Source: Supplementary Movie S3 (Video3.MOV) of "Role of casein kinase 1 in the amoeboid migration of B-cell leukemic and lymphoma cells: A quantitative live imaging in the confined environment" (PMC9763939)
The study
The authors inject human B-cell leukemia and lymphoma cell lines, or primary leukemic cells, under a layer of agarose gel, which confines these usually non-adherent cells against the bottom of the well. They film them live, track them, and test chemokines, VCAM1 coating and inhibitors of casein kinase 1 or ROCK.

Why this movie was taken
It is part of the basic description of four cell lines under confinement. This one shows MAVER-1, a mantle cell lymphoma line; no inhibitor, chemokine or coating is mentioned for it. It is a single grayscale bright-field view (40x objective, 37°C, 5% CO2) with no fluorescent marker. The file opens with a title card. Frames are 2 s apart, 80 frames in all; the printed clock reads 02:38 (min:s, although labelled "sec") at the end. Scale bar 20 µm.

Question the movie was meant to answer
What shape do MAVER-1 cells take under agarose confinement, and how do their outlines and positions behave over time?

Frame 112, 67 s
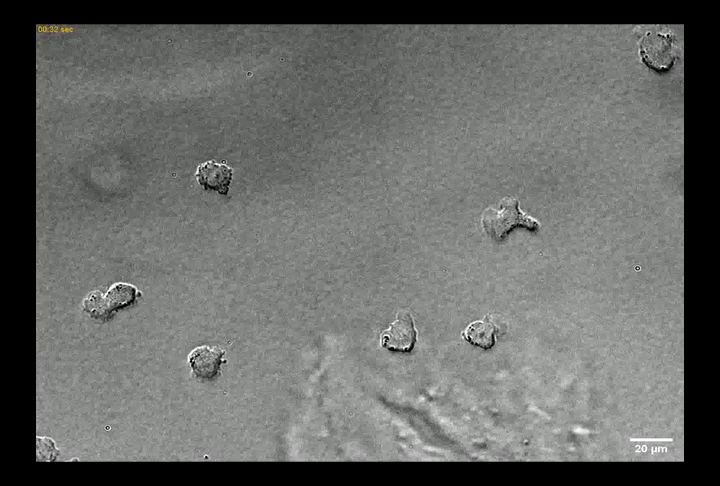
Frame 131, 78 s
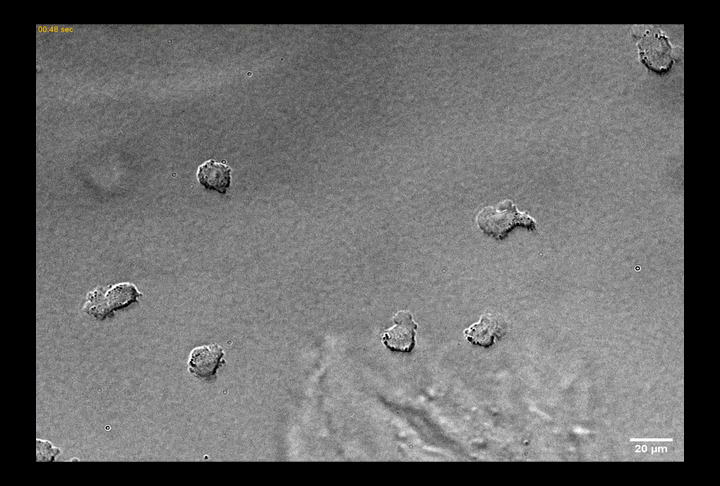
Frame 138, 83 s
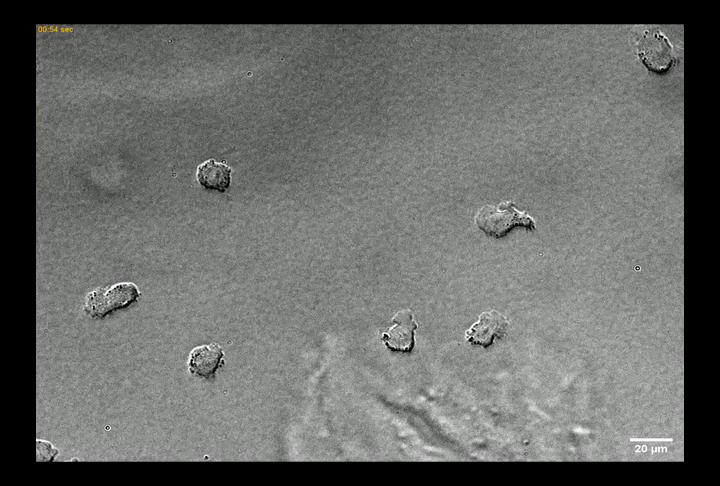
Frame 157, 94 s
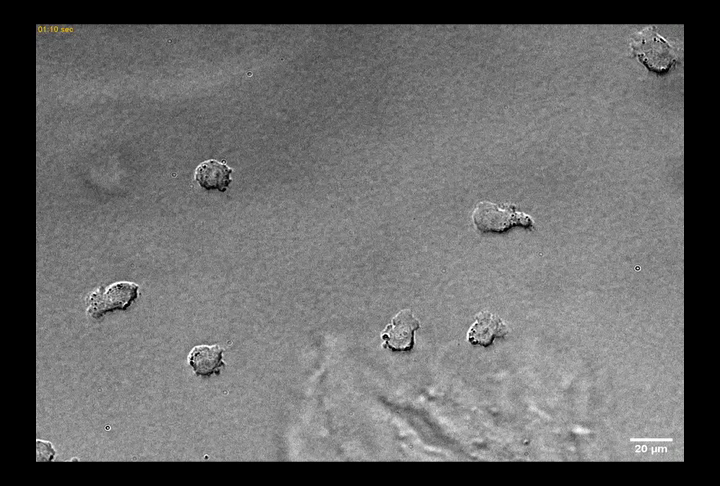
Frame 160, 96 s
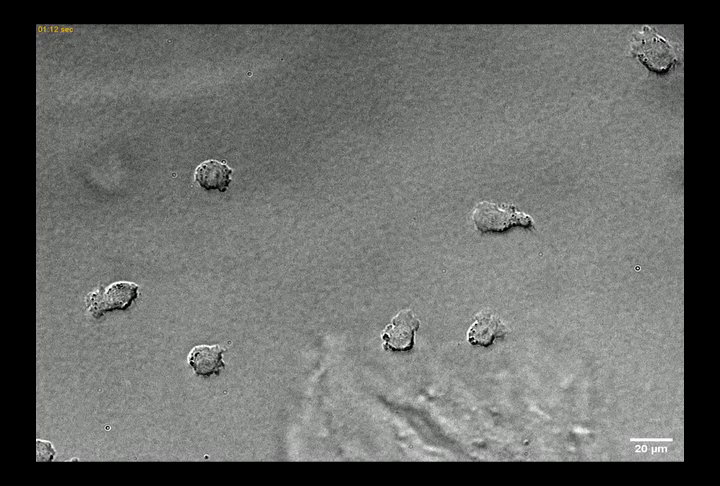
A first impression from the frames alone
The protrusive site seems to sweep round the perimeter in one direction rather than flip to the opposite side. Seen in frames: the thin veil first fans out on the flank away from the knobbed corner (about 00:32-00:54). It is then mainly on the upper side (about 01:10-01:40), breaks into knobs there and on neighbouring edge (about 01:48-02:00), and a ragged projection then grows on the originally knobbed side (about 02:06-02:38). The body hardly moves. The summary calls this a reversal, but the intermediate frames suggest an ordered rotation, with overlapping protrusions at some times. Established knowledge: circulating blebs (circus movements) and travelling actin waves are known in other cell types. Inference: a slow circulating zone of actin assembly or weak cortex could explain reshaping without net travel.

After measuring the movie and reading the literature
Lymphoma cell's protrusion steps partway round its edge
In one barely moving lymphoma cell pressed under gel, the zone that pushes outward stepped in one direction along about 130-150 degrees of the outline in under two minutes while the cell body did not rotate; three other barely moving cells in the movie did not do this, and the behaviour is already known in amoebae.

MAVER-1 lymphoma cells flattened under agarose stay put but keep changing outline. The question was whether one of them flips its protrusion from side to side or moves it round in order.

The claim I keep concerns one cell: 1 of 4 barely moving MAVER-1 cells tested. The other three show no direction. Tests that would establish a circulating wave, namely repeated laps, many cells scored blind, and actin or myosin imaging, cannot be run on this movie.

In that cell the sequence is there. With repeated frames removed and static beads still to 0.1 px, the edge map shows protrusion at the right and upper right (33-50 s), top and upper left (about 80-110 s), then left (130-158 s), as the pictures do. The mean rate is 1.1-1.3 deg/s for all thresholds and centres. The map is directionally asymmetric (p = 0.02-0.03), though uncorrected and in a preselected cell. The inner body turns only about 8 degrees, with a positive control. A direct flip is the wrong word.

Several measurements go against an orderly rotation. The arc is about 130-150 degrees, and the lower side never takes part. The zone hardly moves between 44 and 80 s in most settings, and 10 of 12 settings have a back-step. At higher thresholds the band breaks into about four bursts, which can fall in order by luck. Before 40 s, as the knobbed corner retracts, the centroid swings the opposite way.

Across three movies, 4 of 10 cells gave a directional asymmetry, two of each hand. Only two survive correction, and the three besides this cell also shift or reshape their bodies. There is no fixed handedness and no sign of a general rule.

The best reading is that, in this cell, new protrusions arose beside the previous one. That order is seen; its cause is untested. Chance order remains a serious rival.

The source paper reports in-place, oscillating protrusive activity in MAVER-1 and MINO; in the passages, Figure 1, supplementary Image3 and Table1 that I examined, no order around the edge is given. Figures 2-6 and the other supplements were not opened. The nearest known result is the 'rotation' pattern of laterally propagating pseudopodia in unstimulated Dictyostelium (PMC2581918), with related waves in PMC3305346 and PMC3914813. What is left as new is a single partial instance in a confined B-lymphoma cell, for which I found no report. It is of modest interest.

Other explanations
1. Independent protrusions that happen to fall in order (about 35%). For: about four bursts, and 2 of 24 orders are monotone; preselected cell; L, A, B and M1, M2, M4 show no direction. Against: bursts join into one band at low threshold with overlap.
2. Reversal or flip. For: the knobbed left side retracts first and a projection returns there at the end, so the end state is near the start. Against: activity at 80-140 deg fills the interval at about 80-120 s. Under 5% for a direct flip.
3. Whole-cell rotation: excluded for the inner body, with positive control.
4. Drift, shading or segmentation: beads static, slope unchanged over settings. Under 3%.
5. Circus-movement bleb. For: late knobs. Against: thin veil early, partial slow arc. Not testable without markers.

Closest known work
PMC2581918 (opened), nearest: unstimulated Dictyostelium show 'rotation', a lateral propagation of pseudopodia found by angle-time maps, period 2.5-3.5 min for rotation/oscillation, linked to PI3K. Same: one-way lateral relocation. Differs: amoeba, many cells (n = 53 per state), F-actin imaged; here one partial sweep whose rate would extrapolate to about 4.6-5.5 min per turn (inference). Left as new: only the cell type and confinement, in one cell.
PMC3305346 (opened): location of protrusive activity shifts continuously in Dictyostelium; migrating cells, curvature waves.
PMC3914813 (opened): lamellipodium model citing lateral membrane waves around spreading cells (Doebereiner 2006, not opened) and expecting an actin wave circling the periphery.
PMC6805013 (abstract only): bleb-based protrusion in confined neutrophils.
Targeted search for confined B-lymphoma cells returned only the source paper as relevant; search covers open titles and abstracts only.

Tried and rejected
Whole-outline tip angle was dominated by elongation and the knobbed corner, so excess radius on the upper arc was used; this choice favours the band. First body-rotation attempt failed because the tracker jumped to the dark rim; redone. First bead measure was noise-dominated; replaced. A first pulse script crashed. Video6 was judged by eye only and not counted. MINO cells M1 and M2 seem by eye to relocate their lamella but the directional test was negative; they shift 7-12 um and the test may miss slow sweeps, so they count as negatives.

